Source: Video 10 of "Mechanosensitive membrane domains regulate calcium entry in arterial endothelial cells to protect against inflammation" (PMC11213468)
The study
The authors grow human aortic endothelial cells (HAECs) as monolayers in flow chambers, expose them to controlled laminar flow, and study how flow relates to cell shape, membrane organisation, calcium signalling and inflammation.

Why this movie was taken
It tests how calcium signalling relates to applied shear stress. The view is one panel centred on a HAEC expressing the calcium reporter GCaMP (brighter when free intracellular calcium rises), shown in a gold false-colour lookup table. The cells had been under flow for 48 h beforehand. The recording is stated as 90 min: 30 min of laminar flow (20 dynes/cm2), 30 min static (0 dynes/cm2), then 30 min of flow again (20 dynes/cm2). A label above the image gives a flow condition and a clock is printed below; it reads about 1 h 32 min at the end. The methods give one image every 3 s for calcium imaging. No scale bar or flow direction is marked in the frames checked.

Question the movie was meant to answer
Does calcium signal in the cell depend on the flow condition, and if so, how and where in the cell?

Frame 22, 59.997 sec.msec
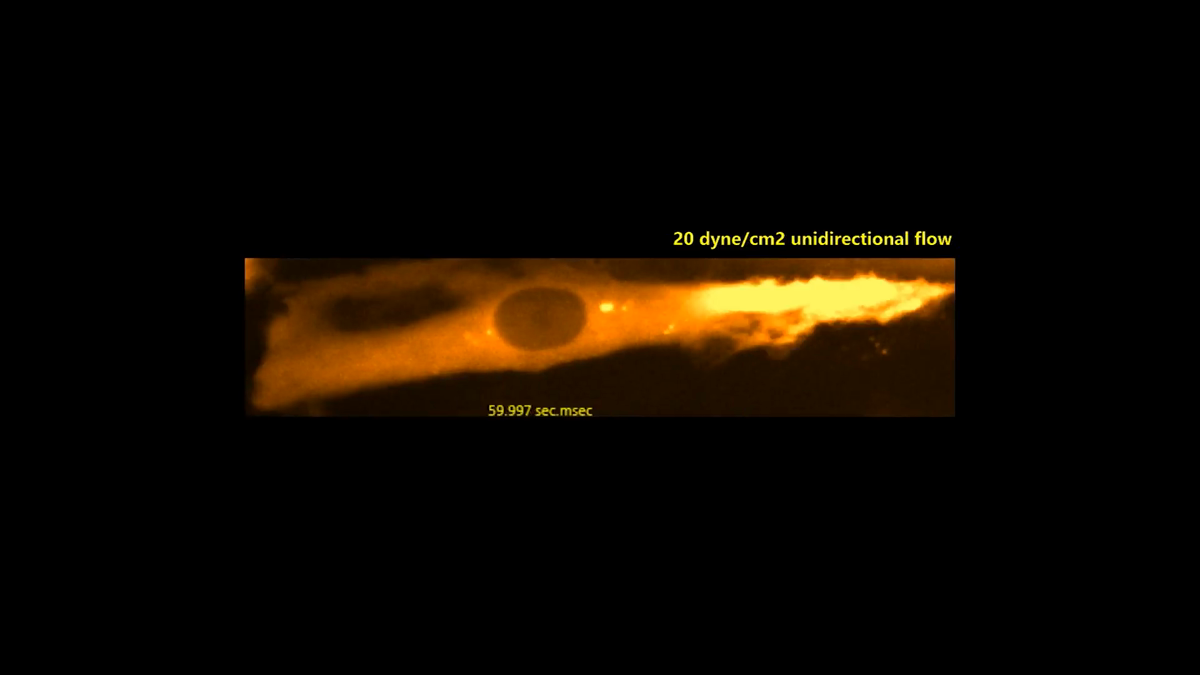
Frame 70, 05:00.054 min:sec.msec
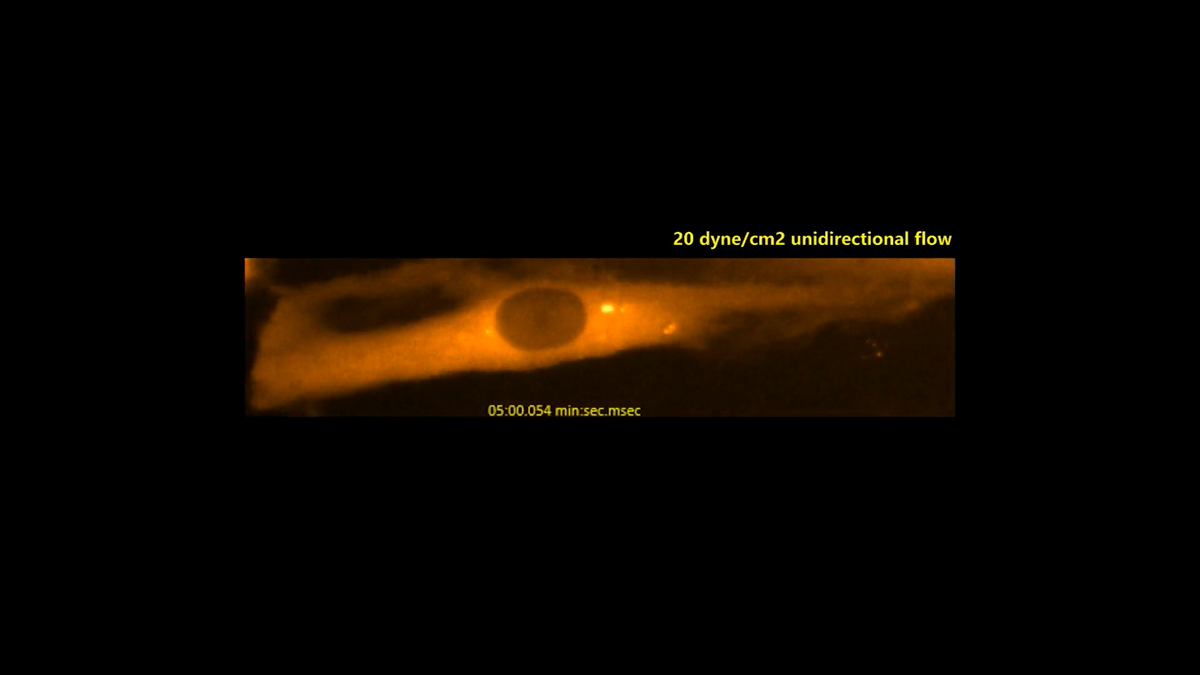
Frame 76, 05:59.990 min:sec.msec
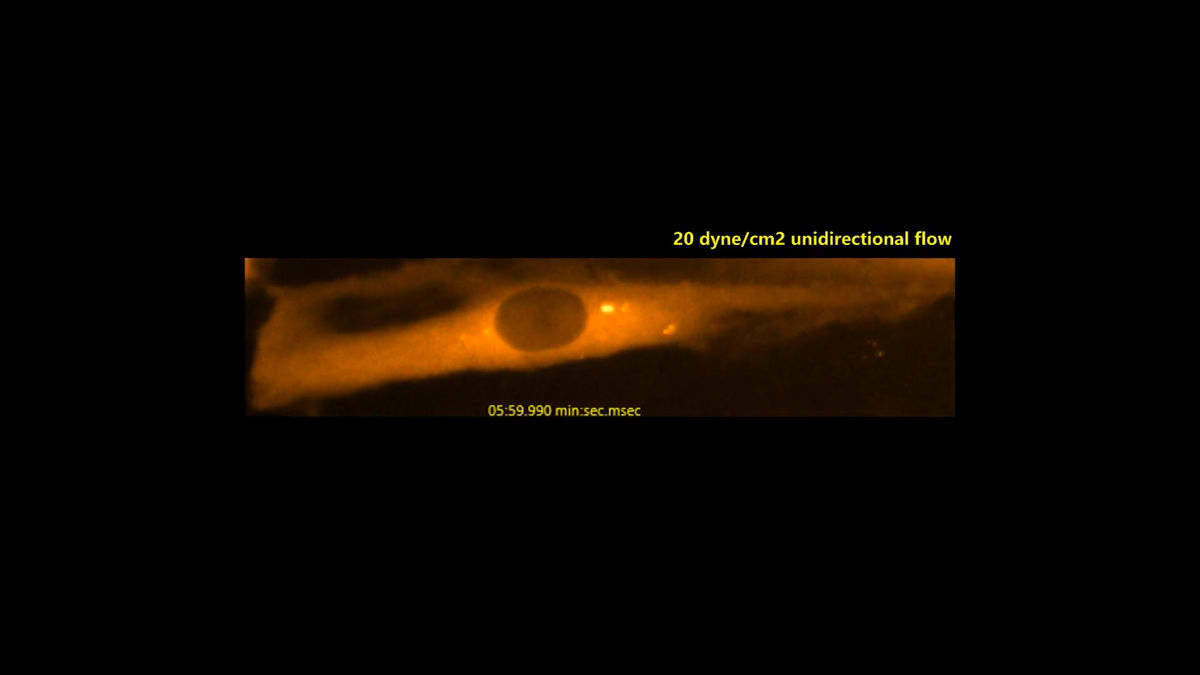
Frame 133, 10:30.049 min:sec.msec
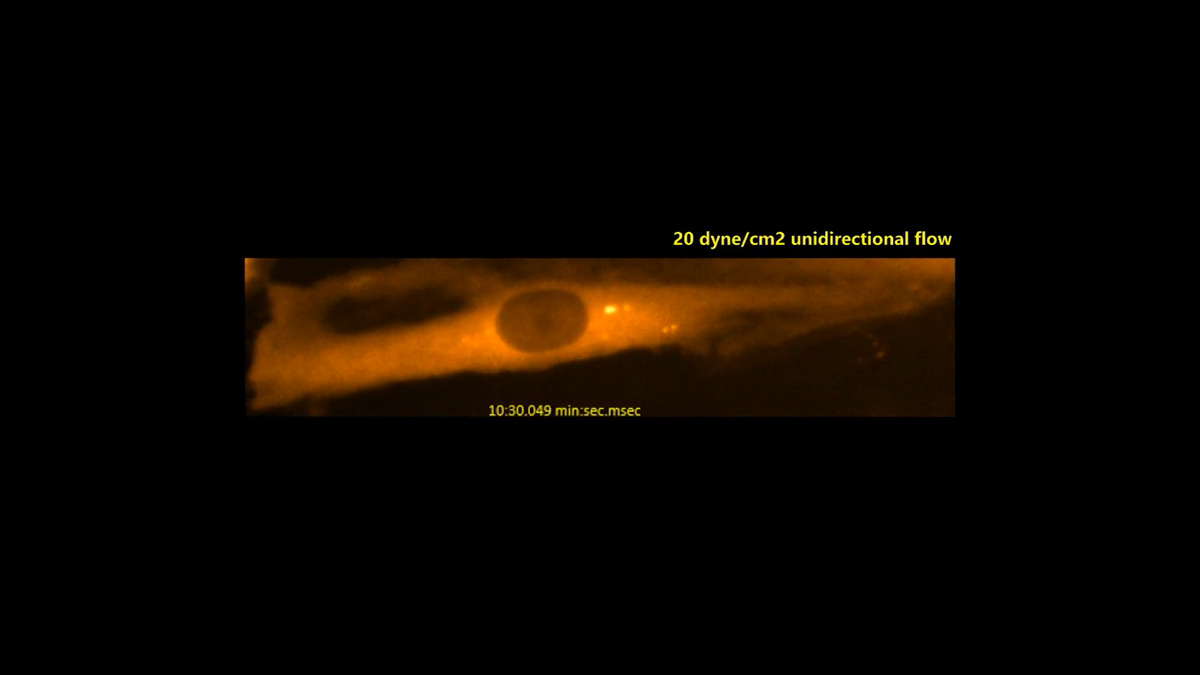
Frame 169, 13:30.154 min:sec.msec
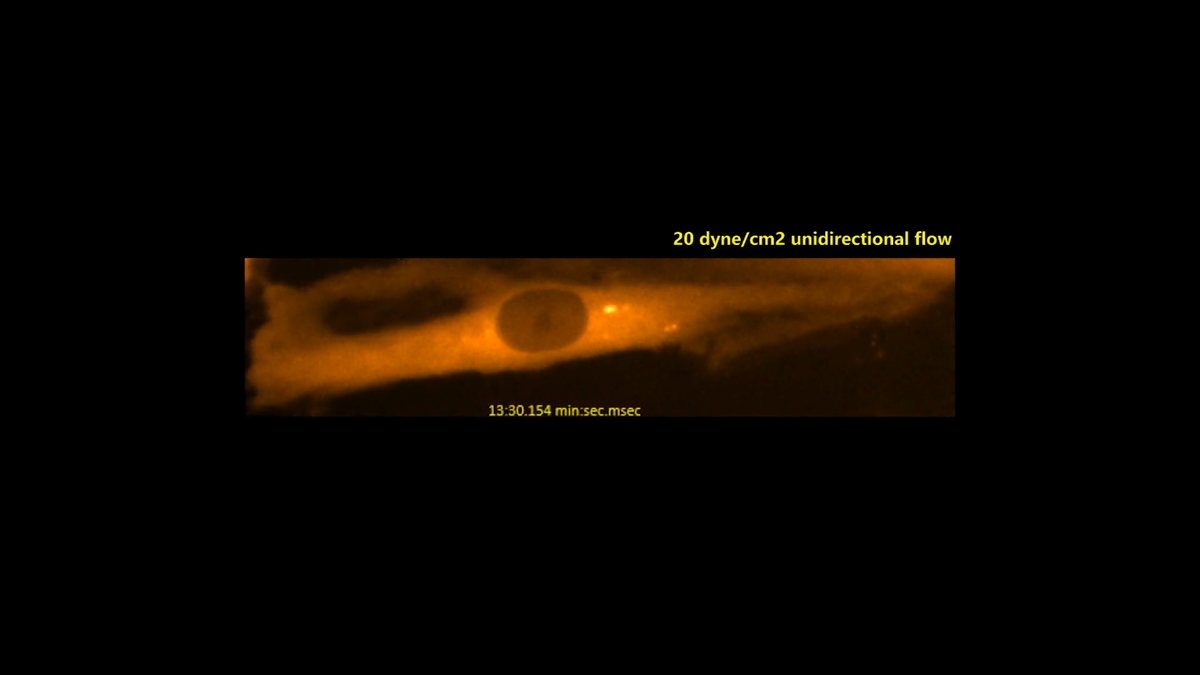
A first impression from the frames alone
The calcium-active arm may be a retracting tail, not only a downstream sensor. Frames: at 1:00 the burst fills the arm out to the image border. At 28:00 the lit arm ends in a rounded tip clearly short of that border, and later tips stay near the shorter position. Over the same flow period the broad end pushes outward. So the cell extends at one end and shortens at the other, and calcium fires at the shortening end. Inference: bursts could reflect tension on adhesions at a trailing edge, with shear acting by loading them, or could drive detachment through myosin or calpain. The 28:00 burst may simply not have filled the last part of the tip, so the retraction needs checking. The notes treat the arm as a shear-sensing site and do not link it to cell polarity.

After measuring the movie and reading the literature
The calcium-flashing cell tip really does pull back
In one artery-lining cell filmed under flow, the downstream tip that flashes with calcium does pull back over half an hour, but it also pulls back without flashes and flashes without pulling back, so no link between the two is shown.

The tests that would tie calcium to retraction failed or could not be run. Tip motion around single bursts was no greater than at random times, a weak test because the movie keeps one image per 30 s. There is no membrane or adhesion marker and no tip tracking with the channel or contractility blocked. Cause and mechanism are therefore untested.

The shape change itself is real, in one cell. Flow runs left to right, so the calcium-active arm is downstream. Bursts can stop short of the tip, so I tracked the unlit edge. During the first 30 min of flow it recedes from the border to about x=690 at one height and from 698 to 682 at another, in 9 of 9 settings. The nucleus stays fixed, which rules out drift, and a dark gap opens where the tip had been. The broad upstream end moves outward in 8 of 8 settings.

The same cell speaks against tight coupling. When flow stops, bursts cease but the tip keeps receding for a while. When flow returns, bursts return without consistent retraction (Fig. 3C).

Video 5 (high flow) partly repeats it. In 15 min 20 of 28 downstream ends withdrew by at least 2 px while nuclei stayed put; among 13 calcium-active tips, 12 did, mean 7.7 px. Against a tail reading, 8 of 15 silent downstream ends and 13 of 23 upstream ends also withdrew inward, although only 2 of those 23 were active. Those cells shorten from both ends. The active-silent contrast (7.7 versus 2.2 px, p=0.05) is fragile: three silent tracks jump abruptly, and without them the silent mean is about 5.0 px. Ends were hand-placed with the composite in view. Automated spots in Video 2 moved somewhat more than bodies, those in low-flow Video 4 did not, and Video 1 shows no net cell motion.

Best reading (inference, about 65%): the shear-dependent calcium domain sits at an end that can shorten, with no demonstrated coupling. A true trailing-edge mechanism is possible (about 15%).

The two source displays of this experiment, Fig. 3C and Supplemental Fig. 4D, plot calcium by region, not end position. The nearest paper opened, PMC8577841, places PIEZO1 at retracting keratinocyte rears and tests causality. What is left as new is that calcium-active downstream tips in these two movies are seen withdrawing: a new case of a known kind, of modest interest.

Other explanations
Trailing-edge calcium: tension at a retracting rear triggers bursts, or bursts drive detachment. For: 12 of 13 active tips in Video 5 withdraw by at least 2 px; in the main cell the other end extends. Against: static retraction without bursts, reflow bursts without retraction, null burst-triggered test, 8 of 15 silent downstream and 13 of 23 upstream ends also withdraw. About 15%.

General shortening of thin ends during imaging (light, temperature or medium change), with calcium incidental. For: both ends move inward in Video 5 while nuclei stay put; some silent ends withdraw too. Against: the main cell's broad end advances in first flow. About 15%.

Optical artefact (unfilled burst, dimming, focus, drift, neighbour overlap). For: unfilled bursts occur (u22, u153), the black level changes, a neighbour overlaps the corner. Against: the resting edge recedes in 9 of 9 settings in first flow, the nucleus is fixed, and a dark gap opens. Under 5% for the first-flow recession; not excluded for small static and reflow changes.

A dim neighbour pushing the tip back: not testable without a membrane marker.

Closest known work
Nearest opened: PMC8577841 (passages). PIEZO1 is enriched at the rear of migrating keratinocytes and at retracting wound-edge regions, and activating it increases retraction. Same: a mechanosensitive calcium channel at a withdrawing end. Differs: channel, cell type, no flow; causality was tested there. The source paper reports that GsMTx-4 does not affect these oscillations.

PMC6863396 (passages opened): caveolae at the rear of cells in 3D matrix promote RhoA-dependent retraction; cites caveolin-1 at the rear of migrating endothelial cells. Differs: cancer cells, RhoA rather than calcium.

PMC11213468 (source, passages and figures opened): same calcium domain and flow dependence; no end-retraction measurement found.

Abstract only: PMC3798183 (endothelial cells polarise against flow); PMC7159923 (calcium influx drives adhesion disassembly); PMC13731646 (endothelial cells migrate against flow in shear gradients).

Left as new: only that calcium-active downstream tips in flow-aligned HAECs are seen withdrawing (main cell plus 12 of 13 tips in Video 5). Coupling is not shown.

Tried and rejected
Burst footprint as tip position: rejected, some bursts stop short. Nucleus threshold segmentation and phase correlation of the arm: unstable or uninformative; replaced by edge profiles. Burst-triggered tip displacement: no effect at either height (rows 48-54: -0.2 versus -1.6 +/- 2.7 px in first flow; 0.2 versus -0.2 +/- 1.1 px in reflow). Video 1 particle-image displacement: no net motion (dx 0.03 +/- 0.03 px, 210 patches), too coarse for tips. Video 3 kymograph: ambiguous behind the drawn outline. Automated active-spot matching, active versus bodies: Video 5 -2.6 +/- 1.3 versus -1.0 +/- 0.5 px (33 spots, difference about one error); Video 2 -2.0 +/- 0.6 versus -0.6 +/- 0.2 (57); Video 4 -1.2 +/- 0.7 versus -1.2 +/- 0.3 (26); includes upstream spots and bad matches at the search limit. Tip speed in blocks with versus without bursts in Video 5: -0.65 versus -0.32 px per block (75 and 205 blocks), not tested for significance and confounded between tips. The first Video 5 event map mixed slow motion with flashes and was replaced by a high-pass version. No further test was run after the review, because the call budget was spent.

